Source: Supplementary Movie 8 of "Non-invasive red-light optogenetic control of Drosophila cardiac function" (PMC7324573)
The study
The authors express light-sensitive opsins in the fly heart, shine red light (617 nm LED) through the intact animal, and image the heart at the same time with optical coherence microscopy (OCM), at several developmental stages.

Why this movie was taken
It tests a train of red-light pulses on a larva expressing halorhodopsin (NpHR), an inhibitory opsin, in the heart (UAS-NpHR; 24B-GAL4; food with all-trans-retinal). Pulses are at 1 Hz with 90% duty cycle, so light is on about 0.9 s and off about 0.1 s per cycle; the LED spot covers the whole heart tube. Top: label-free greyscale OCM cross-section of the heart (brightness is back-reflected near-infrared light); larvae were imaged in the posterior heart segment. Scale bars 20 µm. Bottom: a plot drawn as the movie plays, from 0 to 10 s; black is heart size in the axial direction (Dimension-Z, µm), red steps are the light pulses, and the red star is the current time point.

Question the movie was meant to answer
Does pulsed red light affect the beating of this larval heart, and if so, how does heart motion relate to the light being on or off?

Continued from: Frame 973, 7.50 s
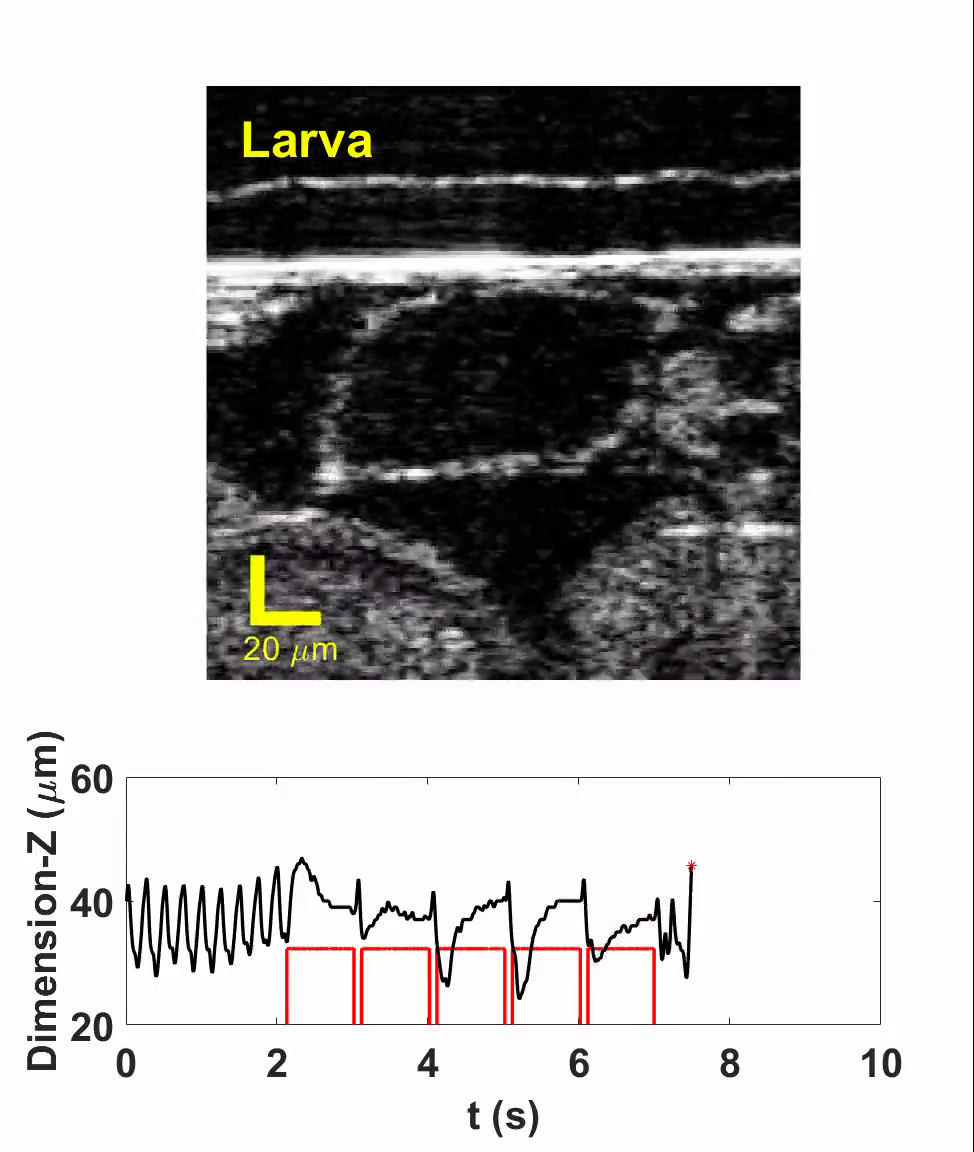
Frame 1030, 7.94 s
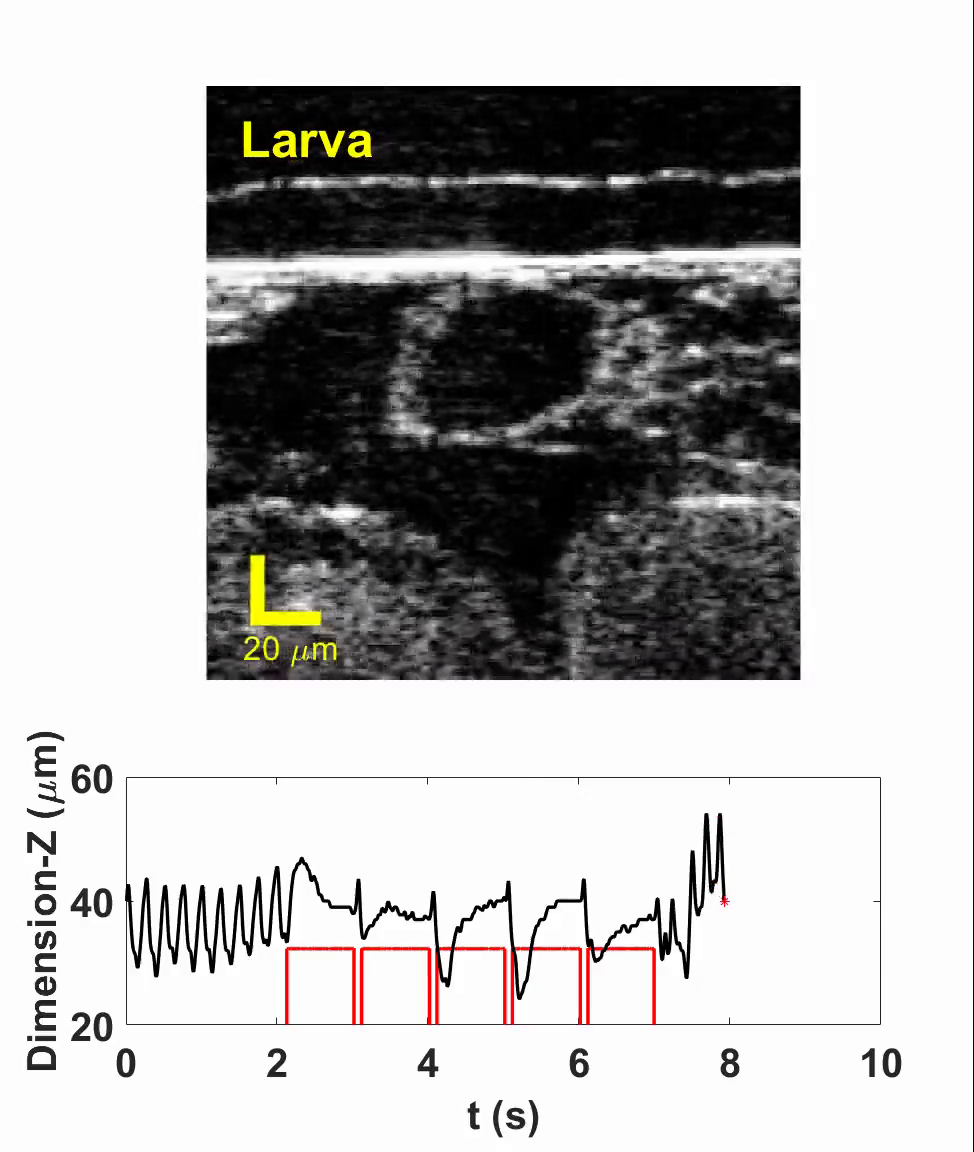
The heart now overshoots its resting rhythm, beating faster and around a fuller chamber in the dark. Axial peaks near 7.51, 7.70 and 7.88 s are only about 0.18–0.19 s apart, or a little over 5 beats per second against about 4 before light. Post-inhibitory speeding is therefore real, but it follows a slow, prolonged first recovery beat.

Each beat is complete: the lumen narrows to about 50 µm with thick side walls by 7.58 s, is wide again by 7.65 s, rounds by 7.72 s, reopens by 7.79 s, and is squeezed again now.

Peaks reach about 54 µm, but troughs also rise, to 38–41 µm, so the swing of roughly 13–16 µm is close to baseline. The gain is mainly in filling rather than clearly in contraction strength. Stretch of the fuller wall, or a hyperpolarization-activated pacemaker current, could quicken firing; recovering body-wall muscle or a small shift of the section could enlarge the chamber.

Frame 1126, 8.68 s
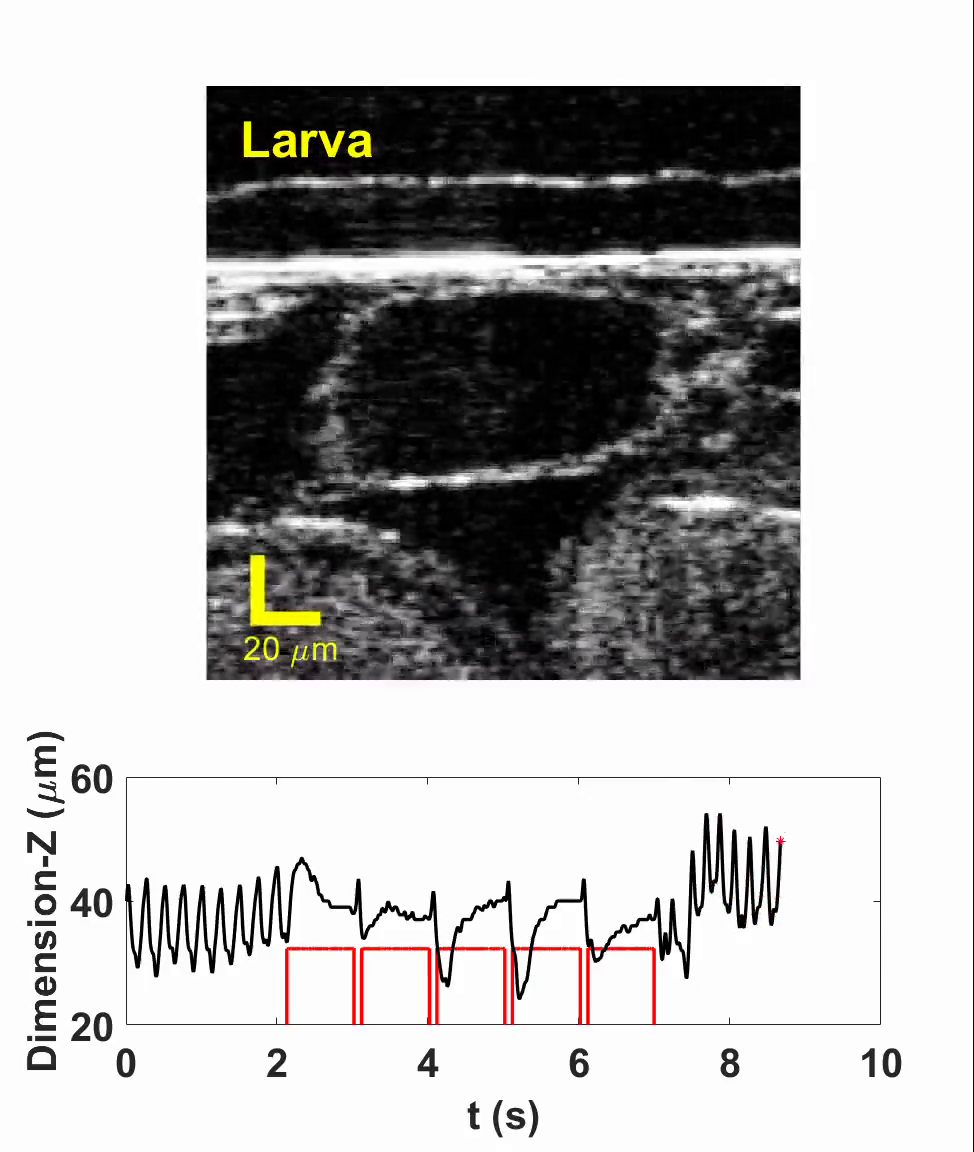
The heart keeps beating without missing a beat, and its burst of post-light speeding is fading. Axial peaks come near 8.07, 8.27 and 8.48 s, with depth again about 50 µm now. The interval has lengthened from about 0.18 s to 0.20–0.21 s, so the pacemaker fires nearly 5 times a second and is drifting back toward its resting 4.

Contraction and reopening alternate as before light. The lumen is nearly 90 µm wide again at 8.19 s, squeezed to about 50 µm with thick side walls at 8.31 s, wide at 8.43 s, squeezed at 8.56 s, and now filled to over 90 µm. The cardiomyocytes therefore show no sign of lasting impairment.

Axial peaks have eased to 50–52 µm and troughs to about 36 µm, still above baseline, while the swing stays near 15 µm. Filling itself is not falling, however: the filled cross-section is about 3,600–4,000 µm², above the 3,450 µm² of the beats before light and if anything still rising. Rate is slowing while the wall stays stretched, which fits a decaying pacemaker current after hyperpolarization better than stretch-driven pacing, though neither is measured here.

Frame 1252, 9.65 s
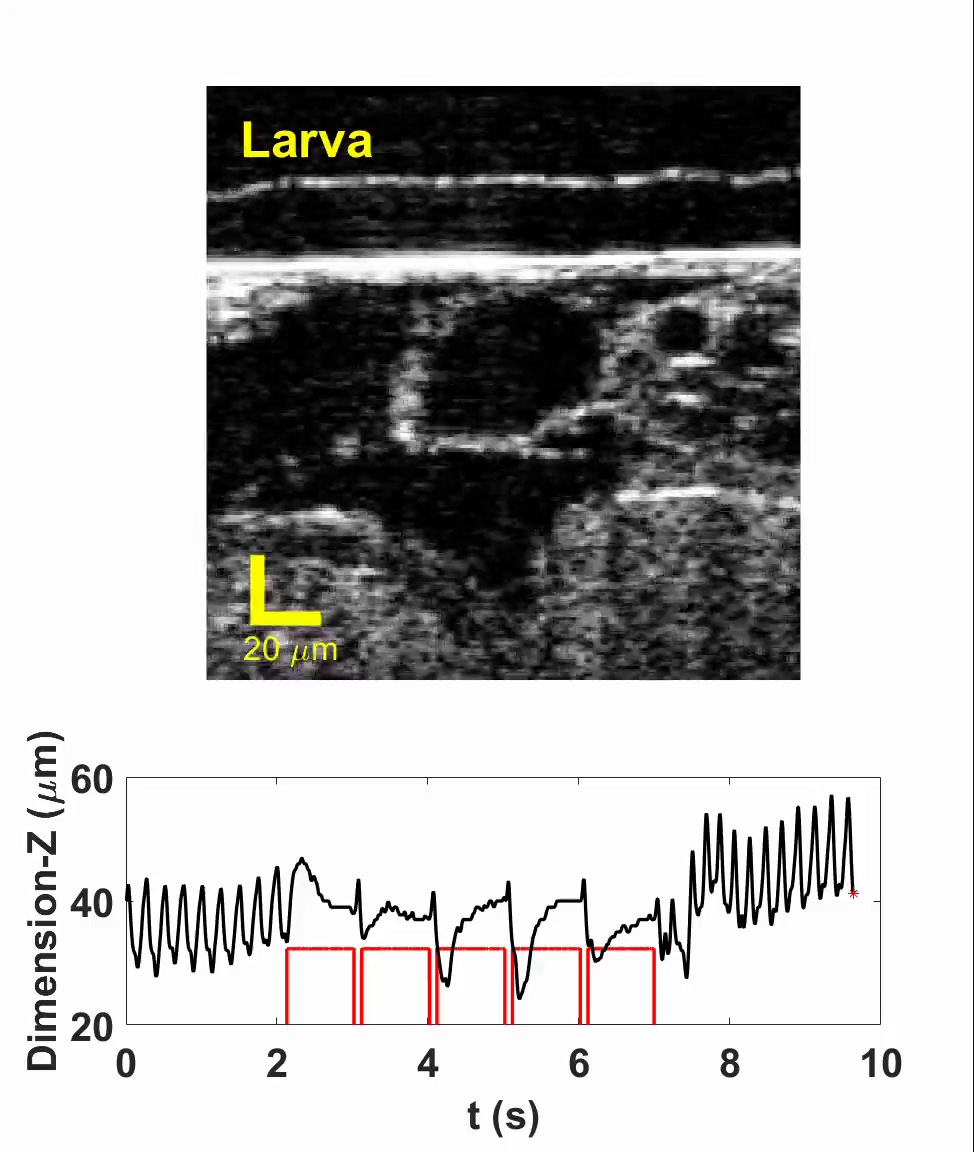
The heart keeps beating in the dark without a missed contraction, and its pacemaker continues to slow toward the resting rate. Axial peaks near 8.69, 8.90, 9.13, 9.35 and 9.57 s lie about 0.22 s apart, or roughly 4.5 beats per second. Each cycle still runs from wide filling to squeeze: the lumen is about 100 µm wide at 9.33 s, has reopened again by 9.49 s, and is now narrowed to about 50 µm with thick side walls.

The chamber is still enlarging, with peaks rising to about 57 µm and troughs to 41 µm. Its cross-section now cycles between about 4,500 and 1,600 µm², so each beat changes it by about a fifth more than before light. Rate and size have parted further, which speaks against stretch-driven pacing; a decaying pacemaker current after hyperpolarization fits better, though it remains a guess. Rising filling or body-wall posture probably explains the enlargement.

In this larva, light held the heart relaxed, each dark gap released one beat, and the arrest was reversible.

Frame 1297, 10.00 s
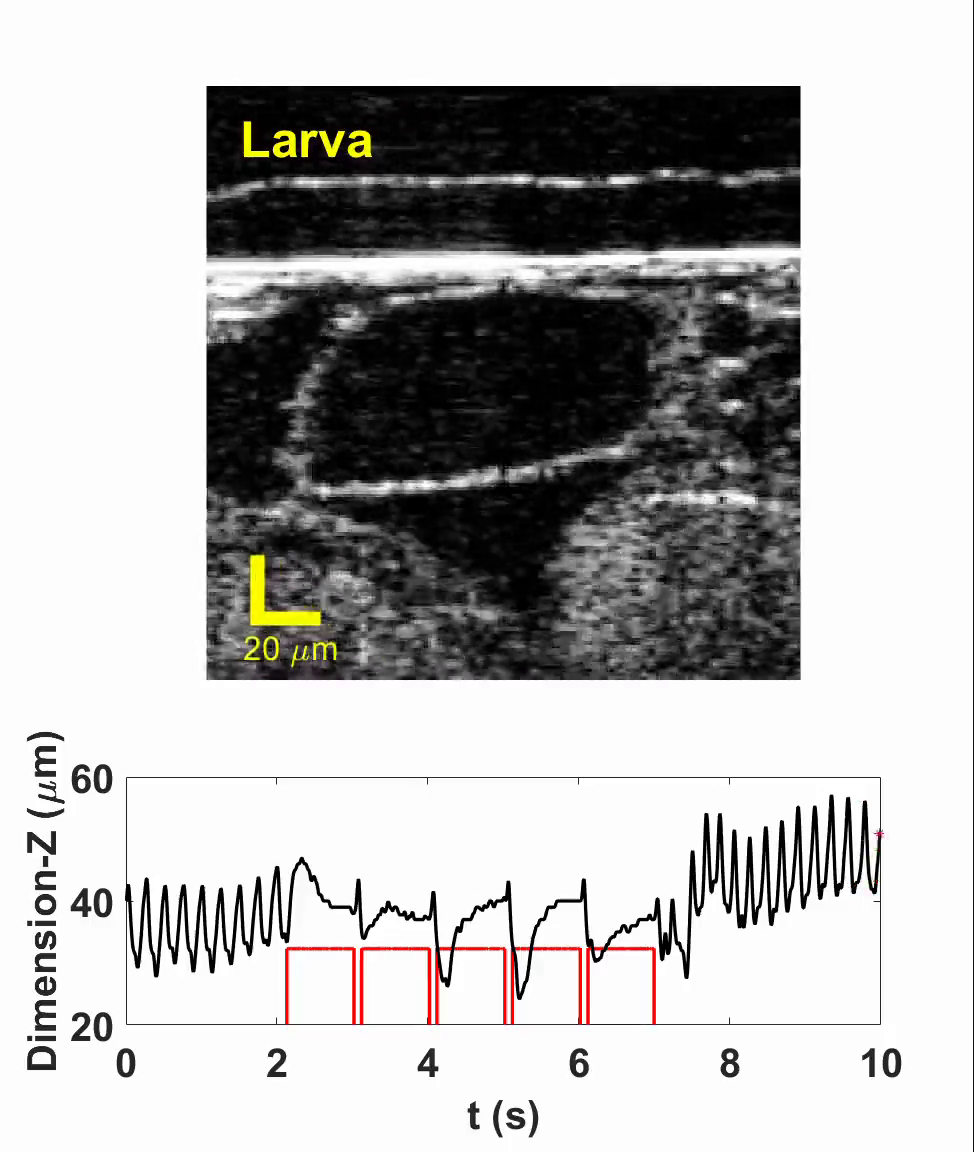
The heart ends the recording beating without interruption, but it has not fully returned to its earlier state. One more complete cycle runs in the dark: the chamber fills to about 100 µm wide by 9.77 s, and axial size peaks near 56 µm at about 9.79 s. The cardiomyocytes then squeeze the lumen to about 60 µm by 9.83 s and 50 µm by 9.88 s. The tube springs sideways again by 9.94 s and is now refilling, about 98 µm wide and 51 µm deep.

The interval remains about 0.22 s, so the pacemaker's slowing has levelled off or become too small to resolve, still slightly faster than the resting 4 beats per second. Troughs stay near 41 µm, so the chamber also remains fuller than at baseline.

The reversible arrest during light fits halorhodopsin silencing the cardiomyocytes. This movie includes no larva lacking opsin or retinal, however, so it cannot by itself exclude a direct effect of light or heating.

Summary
The larval heart is a thin muscular tube paced by its own cardiomyocytes. Contraction pulls the side walls inward and rounds the lumen; on release the tube springs sideways and refills, probably through elastic recoil and alary-muscle tension. In the dark (0–2.1 s) it beat about 4 times per second, with axial size swinging roughly 28–43 µm and drifting slightly upward; its cross-section fell by about two-thirds in each beat. Five red pulses followed, from about 2.13 to 7.0 s. During each, the beat or refilling already under way finished, then the chamber stayed wide and relaxed near 37–40 µm, as expected if halorhodopsin's chloride pumping holds the cells below threshold. Each dark gap released one contraction, peaking near 3.08, 4.07, 5.06 and 6.07 s; another came at about 7.04 s, after the last pulse. A second beat followed at 7.24 s with an unusually long squeeze. From 7.5 s the heart beat steadily, first a little over 5 per second, then about 4.5, around a fuller chamber that peaked at up to 57 µm.

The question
Yes: pulsed red light reversibly changes this heart's beating, and the movie shows it clearly for this one larva. Light on means arrest in relaxation (3.03 s: wide lumen, flat trace). Light off means contraction, starting within about 0.02–0.05 s, peaking axially at 0.04–0.06 s, and often finishing as light returns (4.14 s: narrowed lumen). The heart therefore followed the 1 Hz train, one beat per gap, instead of its own 4 Hz rhythm. The frames from 7.50 to 10.00 s show recovery, with rate still slightly raised. The cause is only partly answered here: no larva lacking opsin or retinal is shown and membrane voltage was not measured. Other evidence favours the opsin: a companion larva with the excitatory opsin ReaChR beats with red pulses instead of stopping, though its pulses are much shorter, and elsewhere the same pump and driver hyperpolarized larval heart muscle and stopped the heart under yellow light, while parental lines did not respond (PMC6789470).

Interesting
1. Each release from light triggers a beat at nearly the same short delay. This could be rebound excitation, through calcium channels freed from inactivation, a hyperpolarization-activated current or loaded chloride. Because 1 s is about four resting beats, this movie alone cannot exclude a hidden rhythm. In companion movies another larva squeezed within about 0.06 s of the end of a 10 s pulse, and an early pupa beat once per gap at a fixed, longer delay, which favours release itself as the trigger. I am confident in the timing, moderately in rebound. Larval rhythm depends mainly on calcium and potassium currents, but larval heart cells also express *Ih* (PMC13208127). Vary pulse length and frequency so gaps fall at other pacemaker phases, then repeat in calcium-channel and *Ih* mutants.

2. After the train, the heart beats faster and fuller, and rate slows while filling stays high. A decaying pacemaker current fits the rate better than stretch does; body-wall posture may explain the size. The overshoot is clear, its cause uncertain, and section drift is possible. Use volumetric imaging, longer recordings and a heart-restricted driver such as Hand-GAL4.

3. The arrested chamber settles to a similar size after different troughs, but it refills more slowly with each pulse: about 0.1 s in the dark, 0.14 s in the second pulse and 0.4–0.5 s in the last two. Tissue beneath the heart meanwhile sinks about 17 µm and largely returns after light. Passive recoil may set the resting size, with light also weakening alary or body-wall muscle. I am moderately sure of the first, less of the second. Compare heart-only and alary-only opsin expression, or cut alary muscles by laser during arrest.

